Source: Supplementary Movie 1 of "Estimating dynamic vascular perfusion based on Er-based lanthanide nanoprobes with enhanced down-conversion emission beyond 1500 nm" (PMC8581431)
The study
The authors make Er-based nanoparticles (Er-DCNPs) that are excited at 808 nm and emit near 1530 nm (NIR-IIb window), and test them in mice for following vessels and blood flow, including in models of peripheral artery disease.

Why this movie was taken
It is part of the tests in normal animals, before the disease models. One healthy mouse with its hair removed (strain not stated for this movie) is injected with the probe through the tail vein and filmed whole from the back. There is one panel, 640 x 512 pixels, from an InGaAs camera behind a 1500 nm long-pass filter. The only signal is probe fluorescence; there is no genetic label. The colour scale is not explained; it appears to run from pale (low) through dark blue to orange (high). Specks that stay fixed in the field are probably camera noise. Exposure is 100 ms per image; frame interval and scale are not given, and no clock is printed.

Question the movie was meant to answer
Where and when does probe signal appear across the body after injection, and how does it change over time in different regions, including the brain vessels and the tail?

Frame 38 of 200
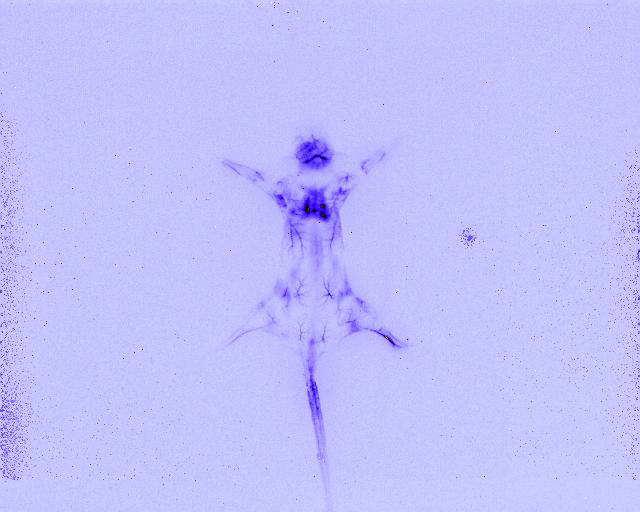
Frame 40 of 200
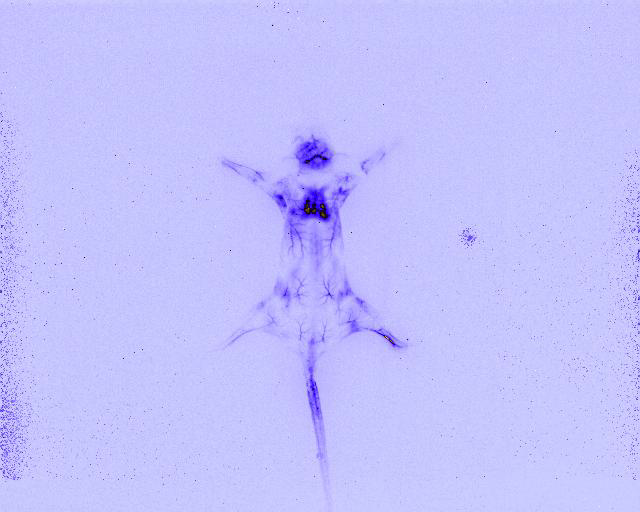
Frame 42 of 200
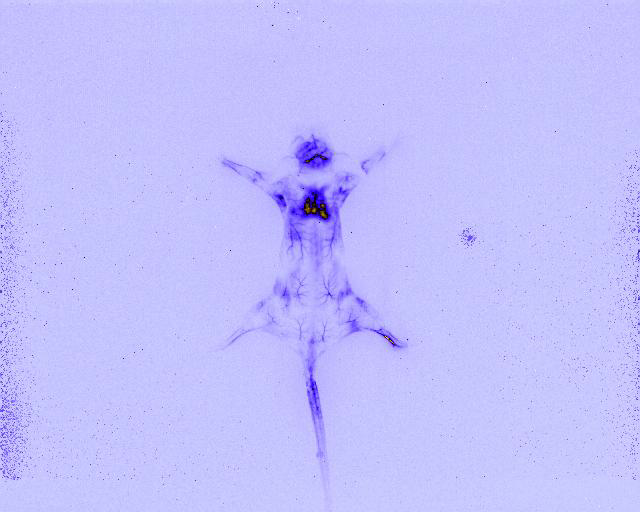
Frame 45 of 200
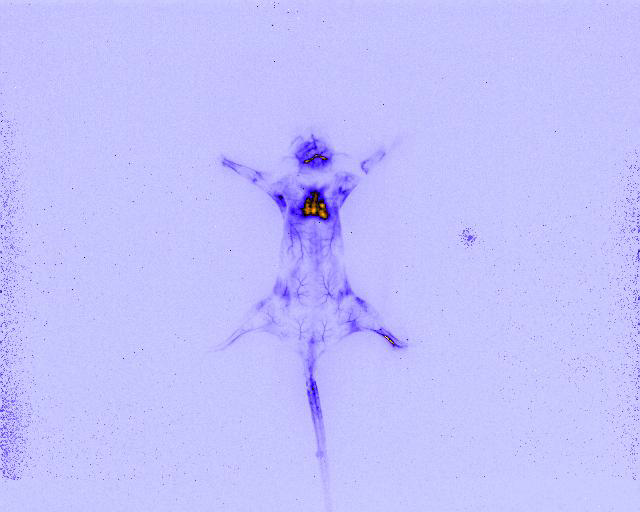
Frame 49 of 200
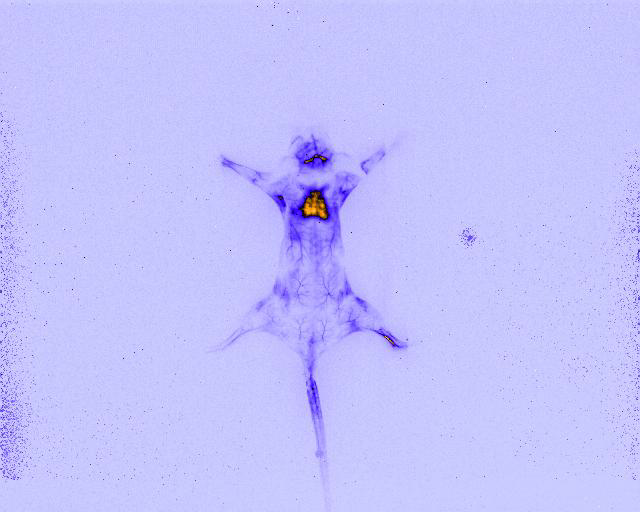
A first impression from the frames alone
The two hind legs of a healthy mouse behave very differently. Seen: one lower leg is far stronger from 38 onward, does not fall when other beds decline after 53, and shows parallel strong vessels extending toward the thigh from about 80 to 182; the earlier notes also place its filling several frames before the other leg. Inference: tight fixation may slow venous return, or tail probe may have backed into leg veins, or arterial flow may be unequal. This matters because the study later uses limb asymmetry as a readout of artery disease.

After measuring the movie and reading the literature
Tail-injected probe reaches one hind leg early
In one of two whole-body mouse films, probe injected into the tail filled one hind leg from thigh to ankle before it showed in the brain or the other limbs, most likely because some of the injection ran backwards into that leg's veins, although the kind of vessel was not tested.

The early event below was seen in 1 of 2 mice whose films show both legs filling. The second mouse did not show it. Whether the vessel is a vein or an artery could not be tested.

After tail-vein injection, probe should pass through the lungs and left heart and reach both hind legs at about the same time as other arterial beds. In Movie 1 one leg breaks this order. The tail lights at frame 14 and the lungs at 21. The image-right thigh follows at 23 and its calf at 24-26, before the interscapular region (27), brain (28), forelimbs (31) and opposite calf (36). The front runs from thigh to ankle between frames 23 and 29, about 0.6 s if 200 frames span the paper's 20 s (inference). The lead is not just brightness: at frame 26 the thigh has over a third of its later level and the brain none. Mid-calf peaks at 29, dips at 32 and rises again from 34, though thigh and ankle end show no dip. The left calf rises once, from about 33.

The likeliest reading is that part of the bolus ran backwards from pelvic veins into one leg's veins (0.65). Entry into the tail artery and flow down one leg artery is not excluded (0.18). Arterial inequality or lighting alone does not explain the order.

Evidence against deserves weight. Movie 2 fills in ordinary order, although room light limits its early frames. The paper's brain curve puts arrival at 2.4 s, earlier than my frame 28, though its own 2.5 s panel shows lungs and no lit head.

The first reader's lasting asymmetry is real: calf right/left 0.30/0.08 early and 0.83/0.19 late on an uncalibrated scale. It occurs in 2 of 2 mice, on the same image side, so posture or lighting may contribute. High signal creeps up the calf from frame 36 to 187 while the brightest point falls after about 80. Slow venous return is possible, not shown.

The paper prints the asymmetry in Fig. 4A and S11-S12 without comment in the passages read. Backward flow into liver after very large tail-vein injections is known; this single leg case is what is left as new. It warns about first-pass leg comparison in this film and does not test the ischaemia results.

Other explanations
1. Retrograde intra-arterial entry: some probe enters the tail artery, backs up to the aortic fork and runs down one leg artery. Fits the fast thigh-to-ankle front and later slow return. Against: lungs light at 21, so much entered veins; two parallel tail streaks look like lateral veins. Not excluded. 0.18.

2. Unequal arterial inflow or a warm leg. Cannot by itself put probe in the leg before brain, interscapular region and forelimbs. 0.05 for the early event; possible for late brightness.

3. Illumination, height or limb rotation. Against for the early event: order, half-time and partial dip do not scale with gain; forelimbs nearly equal. For, as a late contributor: the same image side is brighter in Movie 2 with the mouse turned over, and flank and hip also become brighter on the right. 0.03 early; 0.4 as late contributor.

4. Tight fixation alone: explains pooling, not early arrival. 0.02.

5. Display scaling, splice or motion: no large frame-to-frame jump. Shift at most 0.2 px over frames 60-190; not measured for frames 20-36. 0.01.

6. Unknown or mixed: 0.06. One-sided venous anatomy would explain which side refluxes; untested.

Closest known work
NEAREST: PMC4588196, opened by search words: hydrodynamic tail-vein injection raises vena cava pressure and drives injectate retrograde into the liver. Same: tail-vein injection reversing flow in a tributary of the cava. Differs: volume 8-10% of body weight in 5-7 s, and liver rather than leg. What is left as new: one filmed case, after 100 uL, of apparent backward filling of one hind leg down to the ankle.
PMC2626246, opened by search words: tail-vein ICG in ischaemic and normal mouse hindlimbs at 1 s or 20 s intervals. Same: limb comparison after a tail bolus. Differs: sampling too coarse for a half-second lead; reflux not in the passages read.
PMC3750807, opened by search words: direct limb-vein injection under tourniquet, forward direction. Differs: not tail injection.
PMC4208660, opening only: deliberate retrograde injection into rat femoral vein.
PMC5622117, opening only: Er/Ce NIR-IIb probe.
Searches 27-33 and 38 found no report of tail-vein reflux into one mouse leg, but they match only titles and abstracts.

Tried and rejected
Leg before lungs: rejected, lungs 21 and leg 23. Illumination as the cause of the early event: rejected on order and half-times, kept for late brightness. Splice: no sign. Drift: at most 0.2 px for 60-190, early frames not measured. Foot region beyond the ankle gave no onset, but dots are visible there by eye from about frame 70, so that null is not evidence. Artery versus vein by transverse profile: the early strand lies within 1-2 px of the later bright strand at most positions and a second strand appears later; identity not resolved. Repeat of early filling in Movie 2: not seen, with limited sensitivity under room light. Movie 2's right axilla region missed its vessel, so it was not used for left-right comparison.

